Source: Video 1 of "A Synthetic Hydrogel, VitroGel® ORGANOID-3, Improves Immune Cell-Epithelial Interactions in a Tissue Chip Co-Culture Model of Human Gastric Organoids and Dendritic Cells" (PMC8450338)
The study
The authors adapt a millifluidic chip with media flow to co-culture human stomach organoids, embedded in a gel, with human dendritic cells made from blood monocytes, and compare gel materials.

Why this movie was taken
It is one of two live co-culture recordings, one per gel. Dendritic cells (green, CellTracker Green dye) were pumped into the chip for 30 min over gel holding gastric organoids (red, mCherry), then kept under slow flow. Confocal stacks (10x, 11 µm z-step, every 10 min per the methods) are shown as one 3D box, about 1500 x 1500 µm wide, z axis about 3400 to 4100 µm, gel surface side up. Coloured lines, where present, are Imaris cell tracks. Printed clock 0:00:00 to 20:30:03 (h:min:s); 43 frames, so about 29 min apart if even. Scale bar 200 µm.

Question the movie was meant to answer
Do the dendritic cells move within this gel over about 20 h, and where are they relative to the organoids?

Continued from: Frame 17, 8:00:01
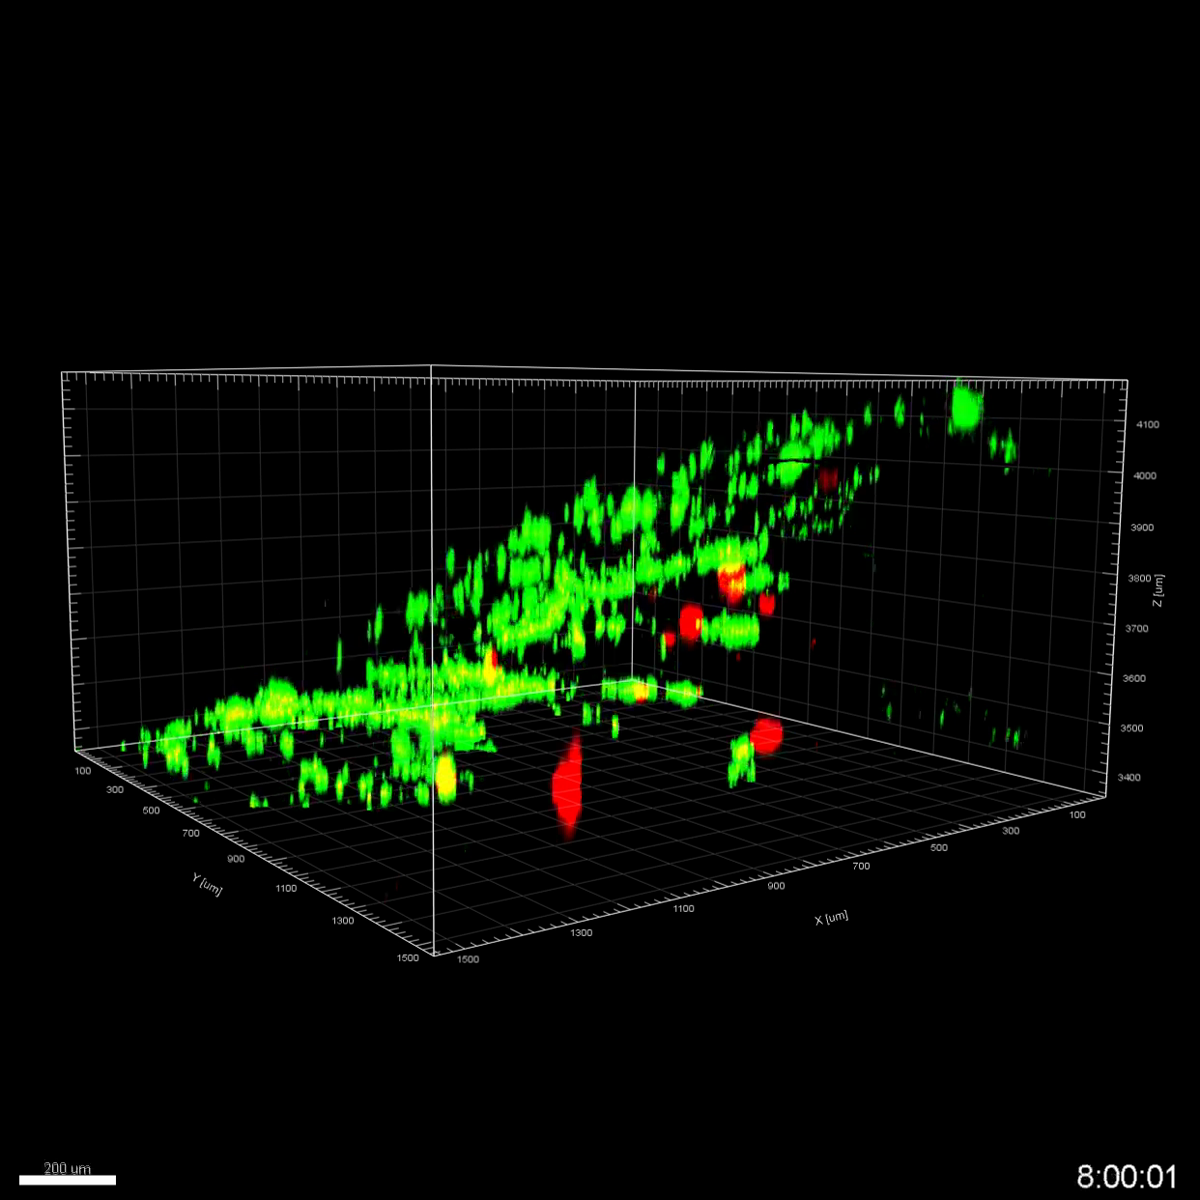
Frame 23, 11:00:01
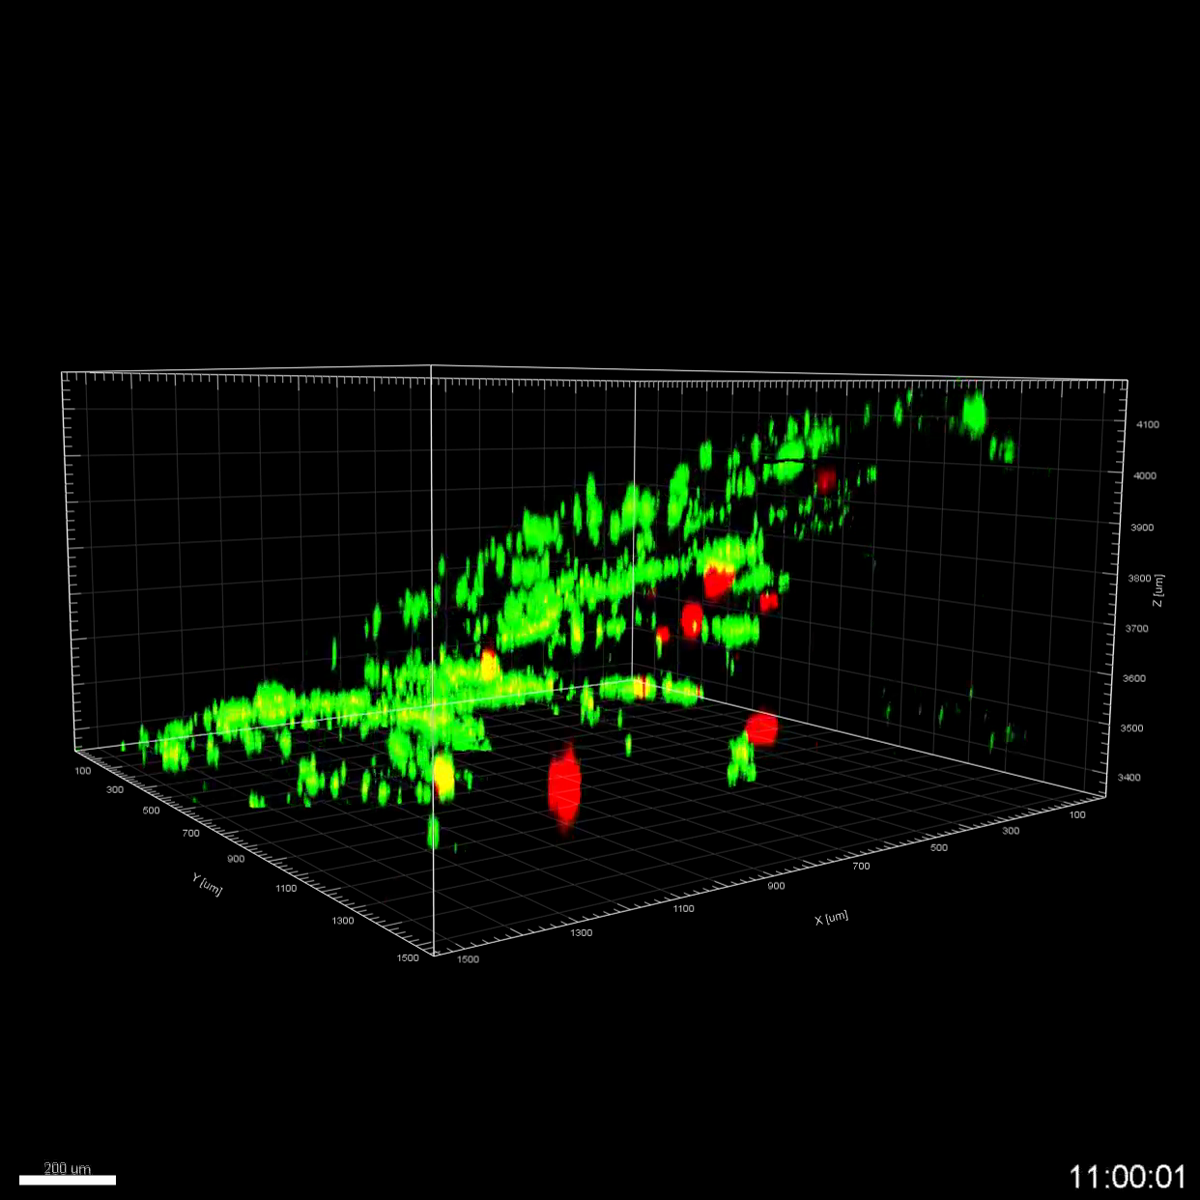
A few more dendritic cells now stand apart below the layer, moving in short steps with long pauses, while the main population stays put. The cell-sized body below the middle of the layer drops roughly 40 µm by 8:30, then barely moves for more than two hours; other small bodies gather above it. In other matrices, dendritic cells alternate runs and arrests like this, sometimes where pores are tight. A new body stands out beneath the dye-covered organoid by 9:30 and then stays. Faint specks lie just under the layer at 8:30 and at that spot by 9:00, so it may have come down from the layer, but entry from the side is not excluded.

The layer itself is not rigidly held. A clump at its upper end stretches out by tens of micrometres at 10:00 to 10:30 and is back by 11:00, as a loosely attached cluster tugged by flow might do. Beside it, an mCherry body that was not visible at the start has brightened steadily, perhaps an organoid gaining mCherry or growing.

The tall organoid becomes shorter and broader, losing its tapered top. Epithelial tension or lumen swelling could do this. Dendritic signal clears from the lower part of one organoid at the layer but covers another more fully. The farthest organoid now drifts sideways only as much as the tall one does, though it rises slightly, and the tall one still has no clear dendritic neighbour.

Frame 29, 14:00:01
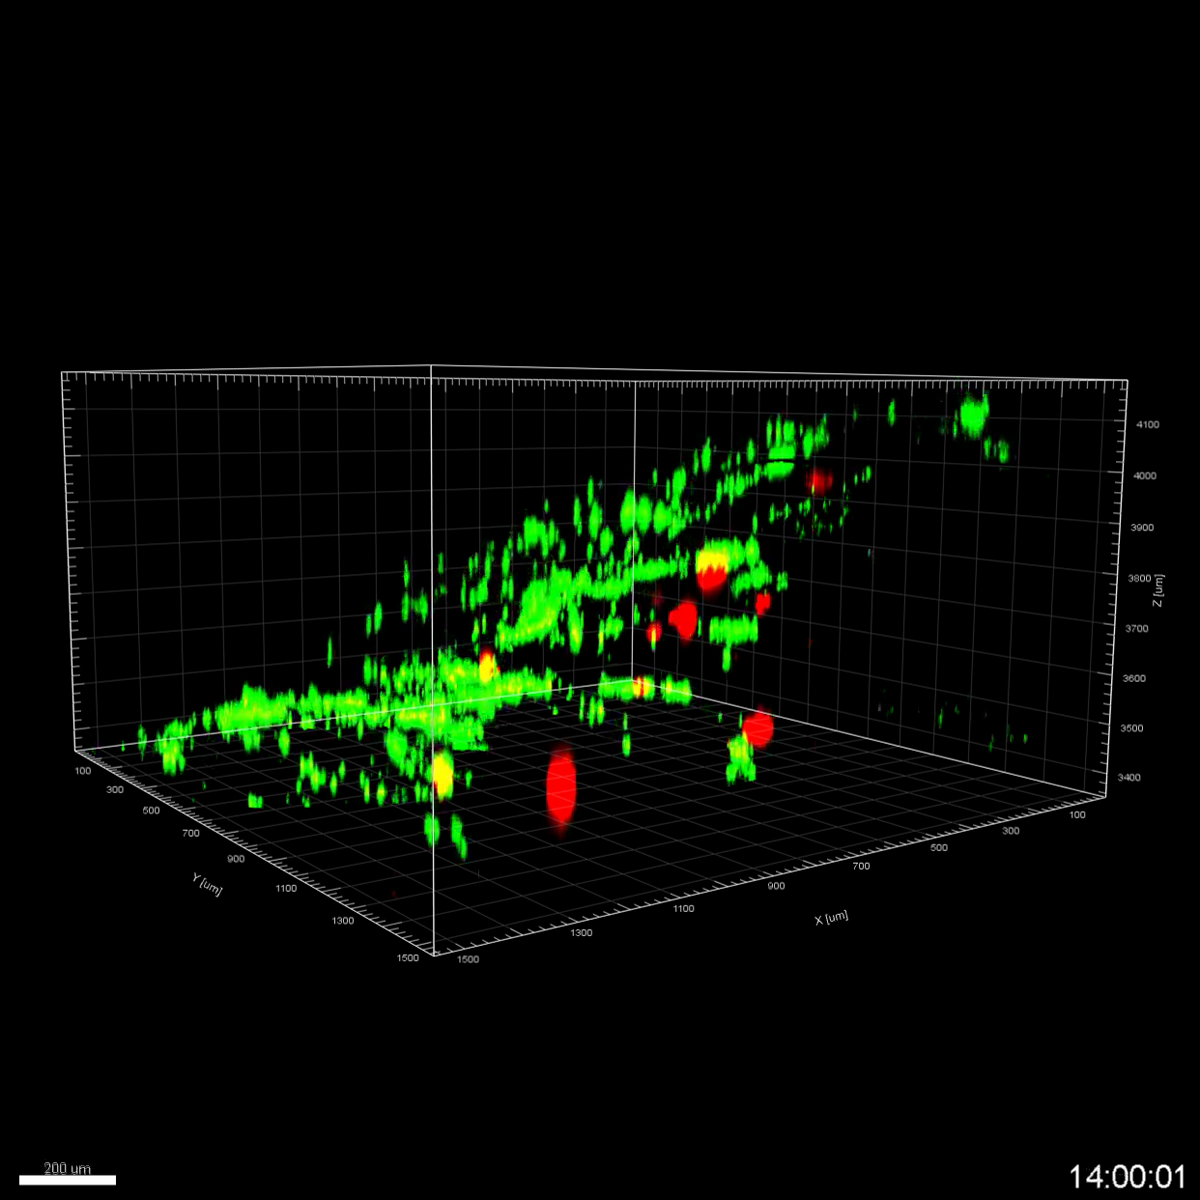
The dendritic cells still behave as a mostly stationary, clustered population with rare movers. Beneath the dye-covered organoid, a thin, stretched body joins the organoid to the lone dendritic cell at 13:00. By 13:30 it is gone and an elongated pair has appeared beside that cell. One or two cells may have squeezed down from the organoid's underside and spread out, though entry from the side is possible because they are not tracked. The scout below the middle of the layer stays paused.

Other cells approach organoids. By 11:30 a small dendritic body lies at the inner edge of the farthest organoid, above the deep group, and stays. By 12:00 another hangs as a short stalk under the dendritic patch beside an organoid, where only specks were seen before. The layer loses more pieces at its upper end, through wash-off, rearrangement or dye loss.

Dendritic association grows on one organoid: CellTracker signal thickens from about a third to half of its outline by 13:00, as a cap on the surface-facing side. Cells gathering there would fit, though contact is unproven. A small organoid gains an overlapping spot. Another organoid bulges sideways at 12:30, recovers and bulges again at 14:00, possibly brief epithelial remodelling. The tall one smooths but gains no dendritic neighbour.

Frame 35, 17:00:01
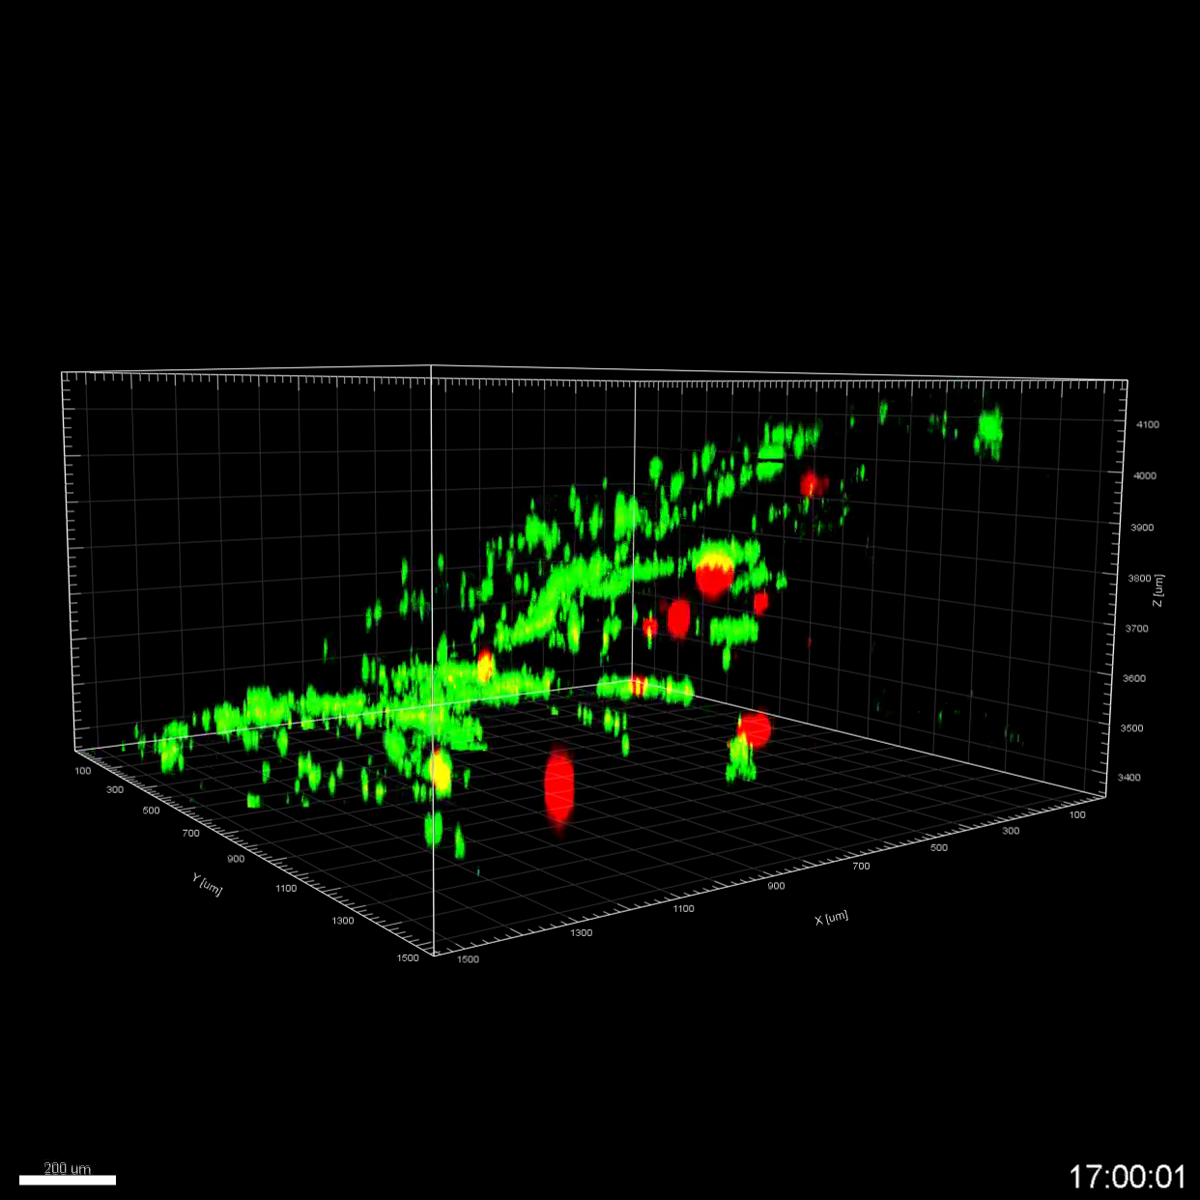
The dendritic cells mostly keep their places, and movement is confined to small groups. At the upper end of the slope, the clump that swung out and back earlier shifts again by about 30 µm along and down, mostly between 15:00 and 15:30, and this time stays beside its smaller neighbours. Local flow dragging a loosely held clump fits this better than coordinated crawling, though both are possible.

Beneath the dye-covered organoid, one cell does seem to travel. The upper part of the elongated pair disappears by 15:30, a small separate body stands higher by 16:00, and it has closed on the first cell by 17:00. A dendritic cell crawling sideways by roughly 30 µm in an hour would look like this.

Below the middle of the layer, small bodies spread by about 15:00 into a short row toward the paused scout, then slow. Several cells may share one easier path through the gel, but they are not tracked.

The dendritic cap covers a smaller share of its organoid, from half to a third, mainly because the mCherry outline grows by about a quarter, through swelling, growth or cell rearrangement. The small organoid's overlapping spot comes and goes, and the bulging organoid rounds up again. The tall one still lacks dendritic neighbours, while the farthest one now overlaps the small dendritic body at its inner edge.

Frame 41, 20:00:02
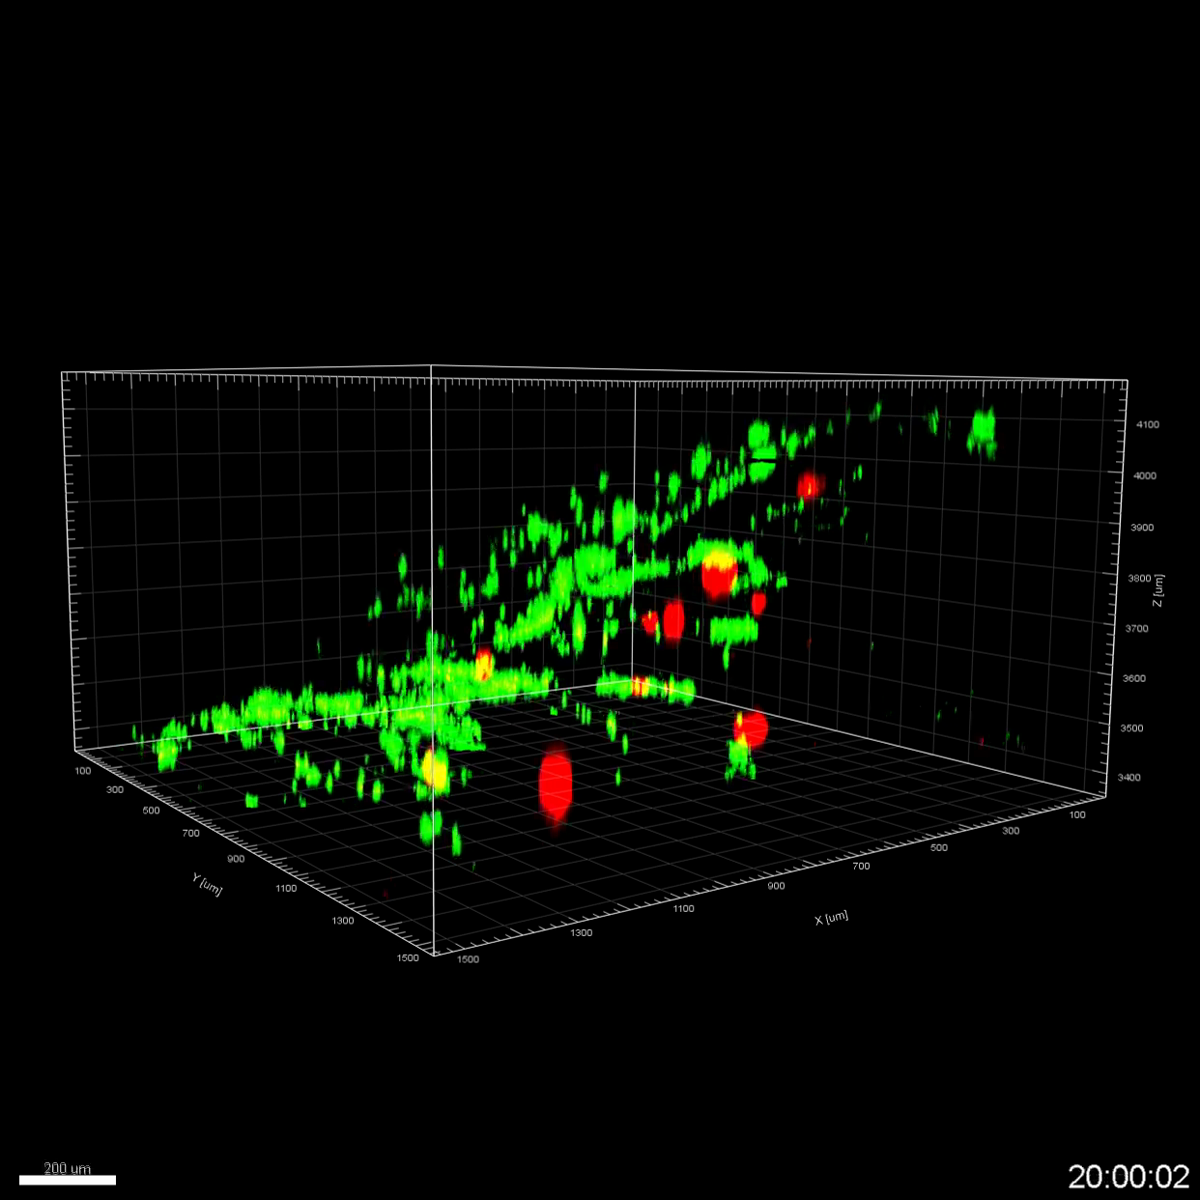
Most dendritic cells stay in the layer and draw into tighter clusters, while only a few pass below it. In the middle of the layer, part of a slanting band becomes a rounded, partly ring-like mound from about 18:30, and a compact clump gathers near the upper end. Short crawls and cell-cell adhesion probably drive this, since both form without new cells arriving in bulk.

A small dendritic body appears roughly 60 µm below the scout row by 18:30 and then barely moves, another advance followed by arrest. Beneath the dye-covered organoid, the cell that arrived beside the first one separates from it and closes up again, so it is still active within a space of some tens of micrometres.

The dendritic cap persists on its organoid, with a little overlap down one side by the end. Of the two smaller organoids near the layer, one bulges again around 18:30 to 19:30, so the gap between them narrows and reopens without fusion; the smaller one has more than doubled its outline since 5:00. The tall organoid broadens slightly and still has no clear dendritic neighbour. The farthest one keeps the deep group and the small cell that overlaps it, so dendritic cells can lie beside epithelium well away from the main layer.

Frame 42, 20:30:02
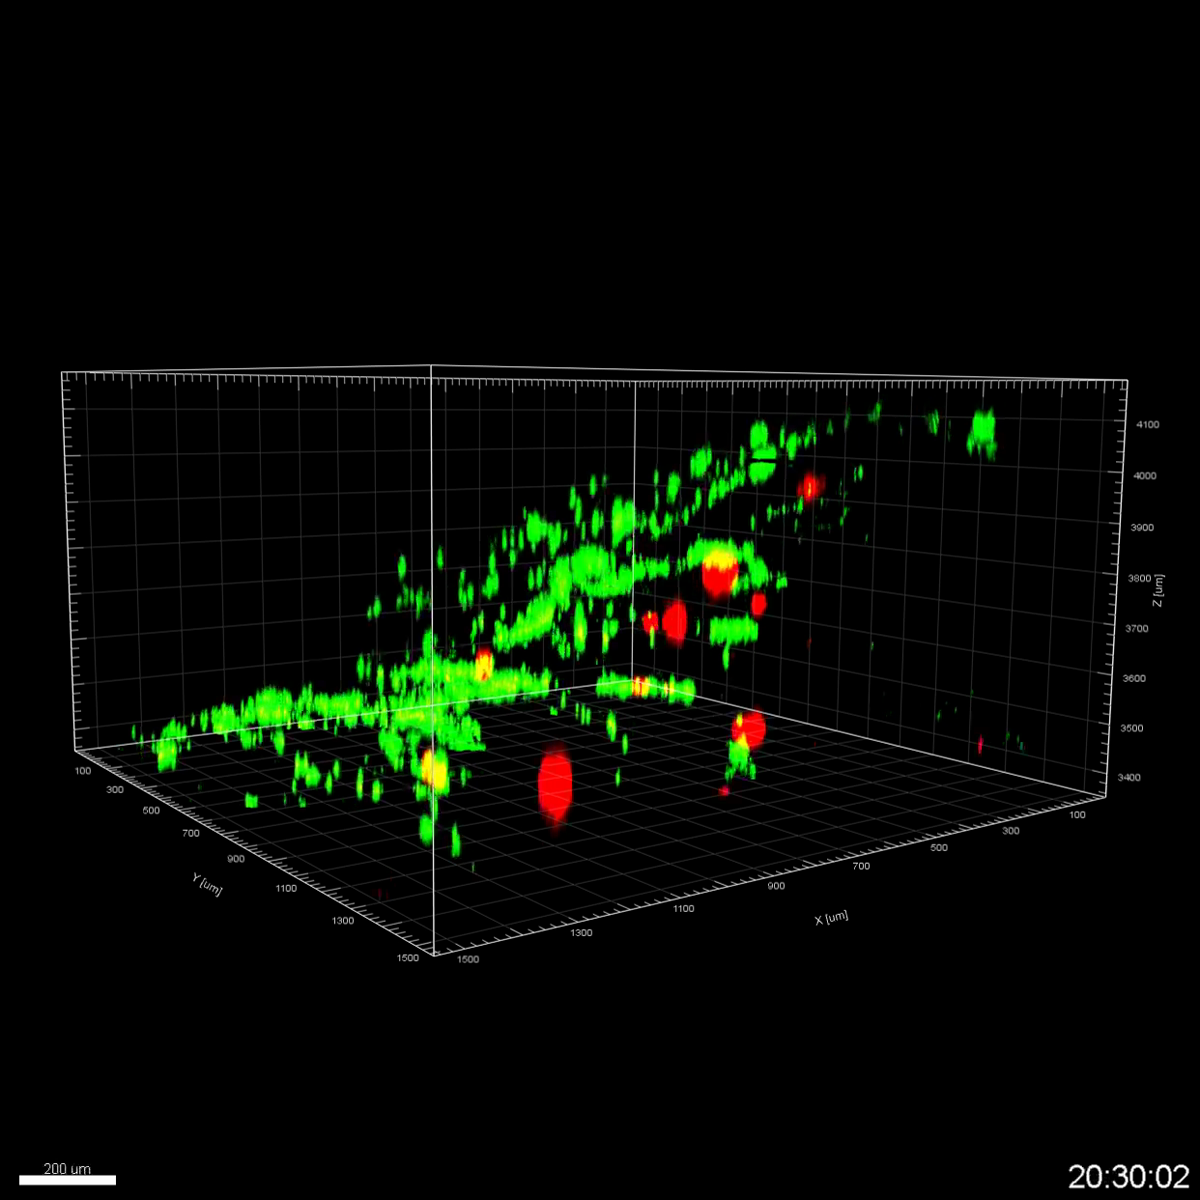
The dendritic cells finish as they have spent most of the movie, as a clustered layer with few active cells below it. The clearest mover is again beneath the dye-covered organoid. Of the two neighbouring cells, one stays put, while the other's place empties and a thinner, stretched body appears about 35 µm higher, between its partner and the organoid. A cell squeezing back toward the epithelium would look like this, and a similar stretched body occupied the same gap at 13:00, so cells may be using one path in both directions. A different cell leaving the organoid's surface is also possible because cells are not tracked.

The scout row and its deepest cell remain arrested, and the cap and mound persist. A small mCherry spot appears below the deep dendritic group, perhaps a shed epithelial cell or fragment, though one frame cannot settle this.

Over 20.5 hours, then, the gel probably permits short, intermittent migration but not general invasion. The tall organoid still has no clear dendritic neighbour, and overlap elsewhere suggests, without proving, contact.

